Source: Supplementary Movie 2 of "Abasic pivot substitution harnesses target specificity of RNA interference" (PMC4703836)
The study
The authors replace single nucleotides of siRNAs and microRNAs with spacers that carry no base, and test how this changes which RNAs are repressed and what the cells do.

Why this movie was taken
It is one of three time-lapses of Neuro-2a (N2a) mouse neuroblastoma cells, each transfected with a different version of miR-124, a microRNA studied for its role in neuronal differentiation. Here the cells received 50 nM miR-124-6pi, in which the nucleotide at position 6 is an abasic deoxynucleotide (dSpacer). The other two movies show unmodified miR-124 and miR-124 with a 2'-O-methyl group at position 2. No fluorescent marker is described; the images are greyscale. Single panel, Lumascope 400, x10 lens, one image every 20 min from 26 to 86 h after transfection. Red text gives the hour. The file opens with a graphic before the cells. No scale bar is given.

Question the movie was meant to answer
How do the shape, arrangement and number of the cells change, if at all, over these hours?

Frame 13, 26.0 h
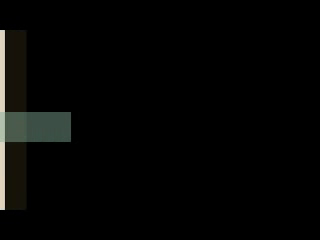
Neuro-2a cells are mouse neuroblastoma cells: adherent neural-crest-type tumour cells that normally keep dividing, but can slow their cycle and extend neurites when pushed toward a neuronal state. In other work, miR-124 helps drive that shift. Loaded into Argonaute, it pairs through its seed, roughly nucleotides 2 to 8, with sites mostly in the 3' untranslated regions of mRNAs, and represses many non-neuronal transcripts at once, including that of the splicing regulator PTBP1.

The miR-124-6pi given here keeps its backbone but lacks a base at position 6, in the middle of the seed. Argonaute can probably still load it, but it loses one seed base pair, and the missing base may also disturb how pairing spreads from the first seed nucleotides to the rest. If the cells' response to miR-124 needs an intact seed, these cells should keep proliferating as compact, neurite-poor cells. Neurite outgrowth with slower gain in number would instead suggest that enough repression survives, although N2a cells also sprout some neurites spontaneously.

No cells are visible yet, because the opening graphic fills this frame. Their density, shape and health about a day after transfection, the baseline for judging any later change, therefore remain unknown.

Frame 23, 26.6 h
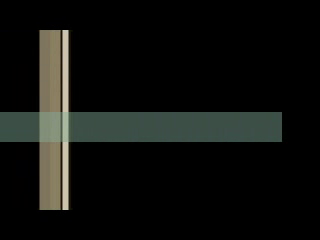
The N2a cells are still out of view: only the opening graphic moves in this interval, so nothing can be said about their shape, number or neurites. The 26.0 to 26.6 h labels come from frame counts and do not show that the culture aged by that much here.

When the cells appear, they will not be an untreated starting point. In other work, transfected small RNAs are usually loaded into Argonaute and lowering target mRNAs within the first day, while proteins already made decline more slowly, at their own turnover rates. Any change in shape driven by miR-124-6pi could therefore already have begun, or could still lag behind the repression. The first visible cells will serve as a baseline only for later change, and the effect of the missing base can be judged only against the companion movies.

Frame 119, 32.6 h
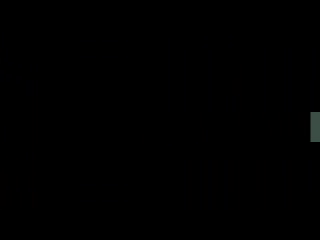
The N2a cells are still hidden, so their shape, number and neurites remain unknown, but the title card now reads "N2a-miR-124-6pi". That settles the treatment, which until now rested on file order and caption: whatever the cells do next, they do with a miR-124 lacking its base at position 6.

Position 6 probably matters because animal microRNAs usually pair with their targets over little more than the seed. In other work, Argonaute pairing begins with about guide nucleotides 2 to 5, and pairing at position 6 helps stabilise the match as it extends. A gap there could therefore release many natural miR-124 targets together, whereas a fully complementary target could compensate with pairing farther along the guide. The card is leaving and the field is nearly black, so the 32.6 h label marks no observed culture age; the cells' own clock must set the baseline.

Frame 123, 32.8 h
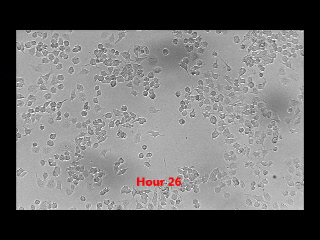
At hour 26 on the movie's own clock, the N2a cells form a populated but unfilled culture, giving the first real baseline. Most are compact, rounded or polygonal, and gather in loose clusters separated by bare substrate. Such islands probably arise as daughters stay close after division and cells stick to one another, though uneven seeding would look similar.

A minority have flattened into spindle or angular shapes, and a few extend thin processes, one of them more than a cell body long. This needs local actin-driven protrusion and microtubules to support the shaft, so the outgrowth machinery is working in those cells. Scattered neurites also occur spontaneously in N2a, so they do not yet show that miR-124-6pi is repressing its targets.

The roundest cells could be mitotic, weakly attached or dying; one still cannot separate these. The open substrate leaves room for proliferation, spreading or neurite growth.

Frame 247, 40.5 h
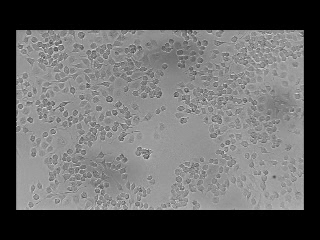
The N2a cells are still dividing and moving, with no lasting shift toward a neurite-bearing state. Compact cells crowd both flanks, and countable bodies rise by about a fifth in roughly seven hours; division probably explains most of this, with some migration into the field. In the gap, a star-shaped cell and a pale neighbour both round up, become doublets and leave pairs of pale, flattened cells within about two hours. That is the sequence of mitosis, when the cortex stiffens, adhesions loosen and the daughters respread.

The long process at the gap's lower edge belongs to a broad, rough-textured body that spreads and contracts several times. It then condenses within one 20-minute step into a dark, lobed mass, loses the process, and crawls to three round cells, joining them in a tight clump. Actomyosin contraction with rapid adhesion turnover could do this in a living cell. It may be one oversized cell or several stuck together.

Other cells still bear short processes, and the gap remains largely open. This fits weakened miR-124 activity after losing the position 6 base, but does not show it.

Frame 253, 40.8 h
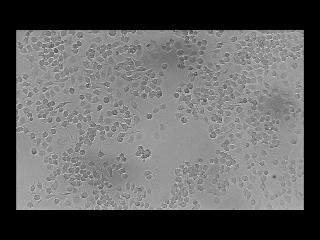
The N2a cells keep remodelling individually while the population holds its arrangement: compact clusters still flank an open gap, and too little time has passed to judge growth in number. At the gap's left edge, a flattened, angular cell beside two small neighbours gives way to a dark, round one. This looks like retraction and rounding within about one imaging step, fast enough for adhesion release and actomyosin cortical tension. Mitotic entry is a good explanation, but detachment or early death remains possible until it divides, respreads or breaks up.

The pale cells in the gap stay flat, so they remain attached, which fits the earlier idea that they are respread daughters. The tight clump changes outline without dispersing, probably because its cells shift while their contacts hold.

In the right flank, a few slender processes become distinct between compact cells. Outgrowth is therefore still possible with miR-124-6pi, but it stays scattered and does not yet suggest coordinated differentiation.

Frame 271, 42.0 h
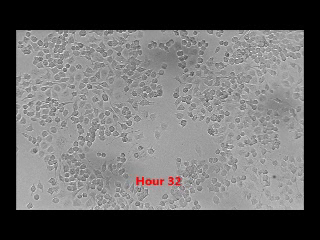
The N2a cells are dividing and reshuffling their contacts, and one of these events settles an earlier doubt. The dark, round cell at the gap's left edge becomes a doublet, then two pale, angular cells flatten in its place, all within about 40 minutes. That is best explained by mitosis: the cell rounds up, is cleaved, and its daughters re-form substrate adhesions. Death is unlikely here. Cycling therefore continues in at least some cells given miR-124-6pi.

The tight clump now loosens into separate bodies, one bearing short spikes, with a faint, flat sheet of cytoplasm between them. Its cells probably gained traction on the substrate and moved apart, showing weak, reversible cohesion.

In the left flank, more cells look angular or spindle-shaped and some bear thin processes, but compact cells still dominate, so there is no general neuronal shift. The clock reads hour 32, but 31 images taken every 20 min separate this from the hour 26 baseline. That is about ten hours, near hour 36, so the label is probably a misprint. Ten hours is still less than a typical cell cycle, too short to judge doubling by eye.

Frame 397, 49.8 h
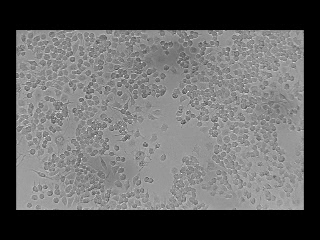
The N2a cells are still filling their territory mainly as compact cells. Both flanks grow more crowded while bare substrate in the central gap shrinks by roughly a quarter to a third, so cells probably add by division faster than they disperse. Two divisions are clear on open ground. A lone round cell below the gap, and a process-bearing cell beside the loosened clump that first retracts and rounds, each become a touching pair within one 20-minute step, with no free neighbour near enough to have joined.

Cohesion varies locally. The lower island beside the gap has tightened into a dense mass, leaving barer substrate and a few flattened cells on its outer side, as expected if cell-cell adhesion and contractility outweigh traction there. In the left flank, an oversized flat cell with a granular centre draws up into a thick, ring-like disc as its neighbours crowd it.

At the gap's left edge, several cells become star-shaped or spindle-shaped. A broad, rough-textured cell spreads where the clump stood, near a thin, straight process whose owner is unclear. Outgrowth is thus more sustained than before, but remains a minority behaviour: it could reflect residual miR-124-6pi activity or spontaneous N2a variation.

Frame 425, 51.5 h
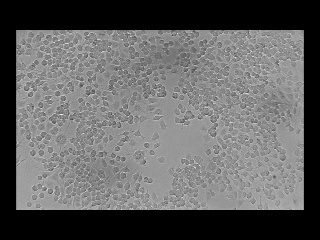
The N2a cells are withdrawing several of their most conspicuous processes, so the outgrowth I called more sustained was transient. At the gap's left edge, the dark, many-armed cell loses its arms and compact cells occupy its place. The long spindle cell at the outer edge of the lower left flank also disappears, leaving rounder bodies nearby. Such losses fit microtubule instability and actomyosin retraction, perhaps before division in some cells, though movement or detachment could also remove a process from view. A few angular cells remain beside the gap, so retraction is not universal.

In the left flank, the tight clump changes shape as compact cells link it to the neighbouring island, probably through crawling and cell-cell adhesion. The central gap stays open, and the interval is too short to judge growth in number. Reversible processes argue against stable neuronal commitment in these particular cells, but do not show whether miR-124-6pi retains activity.

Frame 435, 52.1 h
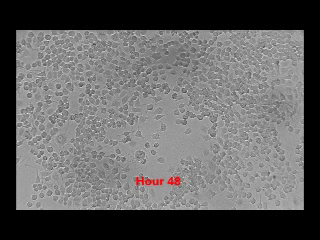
The N2a cells facing the gap are extending and reshaping processes again, while compact, crowded cells still dominate the flanks. At the gap's left edge, a spindle cell bears a fine process reaching almost to the opposite flank, which then fades or shortens. A neighbour forms a curved process that becomes a short spike, while a three-armed cell keeps its arms throughout. Local actin protrusion stabilised by microtubules probably supports them, and open substrate may favour them. My last note leaned too far toward withdrawal: some processes persist, and compression may have hidden fine ones.

A pale, flat cell moves out from the right flank into the gap, probably by crawling, while another at the left edge rounds up, perhaps entering mitosis.

The clock reads hour 48, so the crowding since baseline took about 22 hours, compatible with continued cycling. Neurite-like growth remains a minority behaviour, which weak miR-124-6pi activity or spontaneous N2a outgrowth could explain.

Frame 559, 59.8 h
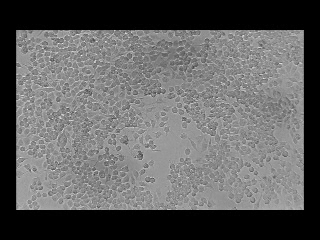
The N2a cells are still adding to their numbers and colonising the gap, while one conspicuous cell body probably dies. In the gap, a flattened cell rounds into a doublet, and pale, spread cells soon lie in its place, as expected of mitosis and daughters re-forming adhesions. More flat or angular cells then occupy the gap's left and upper margins, and spindle cells project from the right flank, so crawling probably adds to division in narrowing it. The left flank's remaining spaces have largely filled.

The large, rough-textured body at the gap's left edge collapses early into a dark, lobed mass that never respreads. This fits apoptosis with cortical blebbing, although a tight cluster could look similar. A mitotic cell would normally have respread by now. Such loss is too local to attribute to miR-124-6pi.

Thin processes still come and go, with compact cells predominant. Sustained growth without general neurite outgrowth fits weakened miR-124 activity, but the companion movies remain the test.

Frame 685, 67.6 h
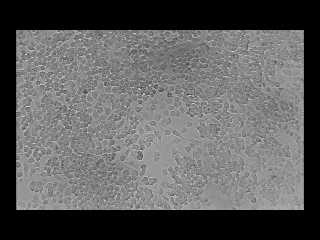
The N2a cells are now closing the gap from both sides, and those at its margins are the most elongated. Angular cells move in from the left and upper edges, while late in the interval cells of the lower right island sharpen into spindles pointing into the open space. A few bear processes longer than a cell body, though individual ones change between images. These could be neurites or the leading processes of crawling cells. Because cells inside the flanks stay compact, free substrate probably favours this shape, more than a culture-wide response to miR-124-6pi.

The flanks pack tighter and the left one loses most of its remaining spaces, so division probably continues alongside migration. The clock reads hour 60 midway, with no obvious arrest of growth.

The dark, lobed mass stays in place without respreading, which argues further against mitosis. It does not visibly fragment either, so a tight cluster remains possible, and my suggestion of apoptosis is still unproven.

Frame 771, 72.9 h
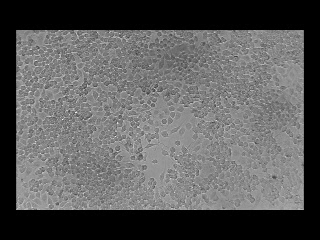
The N2a cells are still crowding, but closure of the central gap has stalled. The left flank packs more tightly, and many outlines there merge into a fine, dense texture. Division without free substrate probably squeezes the cells and may pile some over others, since transformed cells often escape contact inhibition, although focus could also blur the outlines. Smaller bare patches near the lower corners gain pale, angular cells, so spreading continues there.

In the gap, cells change places and shape, but the area of bare substrate stays nearly the same through most of the interval. Crawling probably carries cells both in and out, while cohesion holds the islands together. Several spindles facing the gap shorten or round up, while others form elsewhere, including one with a long, thin process from the left edge. This turnover supports substrate-dependent, reversible elongation more than a lasting neuronal shift under miR-124-6pi.

The dark, lobed mass keeps its place and about its size beside a dark neighbour. It has now gone more than 20 hours without moving or respreading, which favours a dead or dying body over a tight living cluster, though nothing here tests viability directly.

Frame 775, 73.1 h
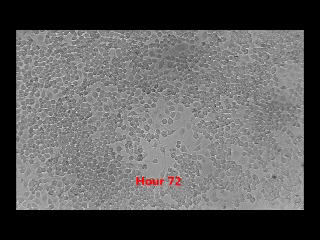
The N2a cells are still cycling and reshaping at the gap while the crowded flanks hold their arrangement. In the open gap, a lone round cell is succeeded by two small, touching bodies, as expected when a mitotic cell is cleaved. A neighbour moving in is less likely given the bare substrate around it, though respreading daughters would be firmer proof.

The long process reaching in from the left edge is gone, and nearby spindle cells have shortened or rounded. An angular cell in the gap now bears a fine process, perhaps the same cell after crawling or a different one. Only one imaging step, 20 minutes, separates these states, so whole processes here can be withdrawn or moved within that time. Retraction this fast fits actomyosin contraction and microtubule loss in processes that were never stabilised, and elongation still looks reversible.

The dark, lobed mass persists unchanged, leaving its fate open. The clock reads hour 72, so about 46 hours after baseline, with miR-124-6pi given three days ago, compact cells still predominate without a general neuronal shift.

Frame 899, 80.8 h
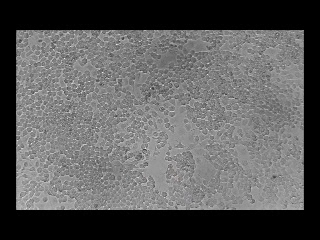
The N2a cells are drawing together into tighter, probably thicker islands, so cohesion now shapes the culture more than spreading does. The island on the gap's lower right contracts into a dense mound, exposing a smooth patch on its outer side. The patch is about three cell widths across, darker than the open gap, with a curved rim and a faint granular centre, so it is probably one or more very flat, oversized cells and not bare substrate. Smaller clearings open in the upper crowd, next to a dark clump, and may be lined the same way. Cell-cell adhesion and actomyosin tension probably outpull substrate adhesion among the compact cells; crowding or depleted medium could help.

The left flank stays densely packed, so I see no culture-wide loss, but piling would now hide any gain in number. In the gap, a small cell crosses from the left edge along a thin process in about an hour, touches a lone cell, and the two then separate. Late on, the lone cell flattens and elongates. Motility and elongation therefore persist, but each process is brief, which argues against stable neuronal differentiation under miR-124-6pi.

The dark, lobed mass separates into smaller dark bodies, which favours death without proving it.

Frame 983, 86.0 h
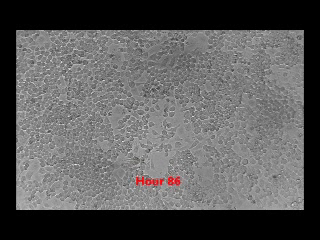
The N2a cells end the movie crowded and still rearranging, and the earlier tightening proves partly reversible. The dense mound at the gap's lower right loosens, blurring its border with neighbours, while cells enter the gap from above and from the left flank, leaving a smaller opening. Meanwhile, new clearings appear within the left flank beside the gap. Local shifts between cohesion, contractility and traction probably move cells from one place to another, although detachment could also open space. Elongated outlines emerge in the smooth upper clearing, again suggesting that flat cells line such patches, and a few spindle cells stand at the gap's right side.

Over the 60 hours from hour 26 to 86, the cells became much denser yet stayed mainly compact, with scattered, mostly transient processes. In the companion movie, cells given unmodified miR-124 stay in separate islands and end joined by a web of long, thin processes; with the 2'-O-methyl version, long processes are fewer. The contrast supports a loss of miR-124 activity when position 6 lacks its base. In N2a cells, other work found miR-124 targets fully derepressed by this change (PMC6183071). These single fields began at different densities and lack an inactive-RNA control, so the movies alone do not prove the cause.

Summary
Neuro-2a cells are cycling neuroblastoma cells that can extend neurites. In other work, miR-124 pushes cells toward a neuronal state by pairing its seed with many mRNAs. miR-124-6pi lacks a base within that seed, and in N2a cells this change released miR-124 targets from repression (PMC6183071).

At clock hour 26 (label 32.8 h), mostly compact cells formed loose islands around open substrate. Near hour 36 (42.0 h; the clock's "32" disagrees with the image count), one dark cell had rounded, become a doublet and given way to two spreading cells, among the clearest of several divisions. By hour 48 (52.1 h) the flanks were crowded, and around hour 60 (59.8 to 67.6 h) angular and spindle cells were colonising the gap, probably by crawling and division together. By hour 72 (73.1 h) narrowing had stalled. Islands then contracted and opened clearings (80.8 h), and partly loosened again by hour 86. Processes came and went throughout, without general neuronal morphology. Cohesion, actomyosin tension and substrate adhesion probably set these arrangements.

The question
The movie answers this partly. Number rises: countable bodies increase by about a fifth between image hours 28 and 35, against 0 to 10% with unmodified miR-124 and 14 to 20% with the 2'-O-methyl version. Division and migration both contribute, and later crowding prevents a reliable count. Arrangement shifts from loose islands to dense sheets and mounds, with a smaller gap and new clearings at 80.8 and 86.0 h. Shape changes locally: gap cells flatten, elongate and retract (52.1, 67.6 and 73.1 h), but most stay compact. With unmodified miR-124, cells instead remain in separate islands and end linked by long processes. This fits lost miR-124 activity in miR-124-6pi, but each condition is one field, starting densities differ, and there is no inactive-RNA control.

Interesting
1. Elongated cells concentrate beside open substrate, most clearly at 67.6 h. Free space may favour protrusion here, whereas the lasting neurite web appears with unmodified miR-124. I am moderately confident, as crowding hides processes. Test by plating all three RNAs and an inactive control at matched densities, and staining for βIII-tubulin.

2. Crowded islands contract, open clearings, then partly loosen (80.8 to 86.0 h). At least one clearing is probably covered by very flat, oversized cells. The rearrangement is fairly certain; its mechanism is not. Test with low-dose blebbistatin, cadherin blocking and fresh medium, with a membrane dye to find flat cells.

3. Two unusually large bodies behave differently. One in the left flank is flat at first, draws up into a disc by 49.8 h and survives among its neighbours. At the gap, a rough body condenses and crawls (40.5 h); probably the same one respreads, condenses again in one imaging step (59.8 h), and never respreads, breaking up by 80.8 h. They could be polyploid cells after failed cytokinesis, the second later dying, or tight clusters. Confidence is low. Test with live DNA and membrane dyes plus a caspase reporter.

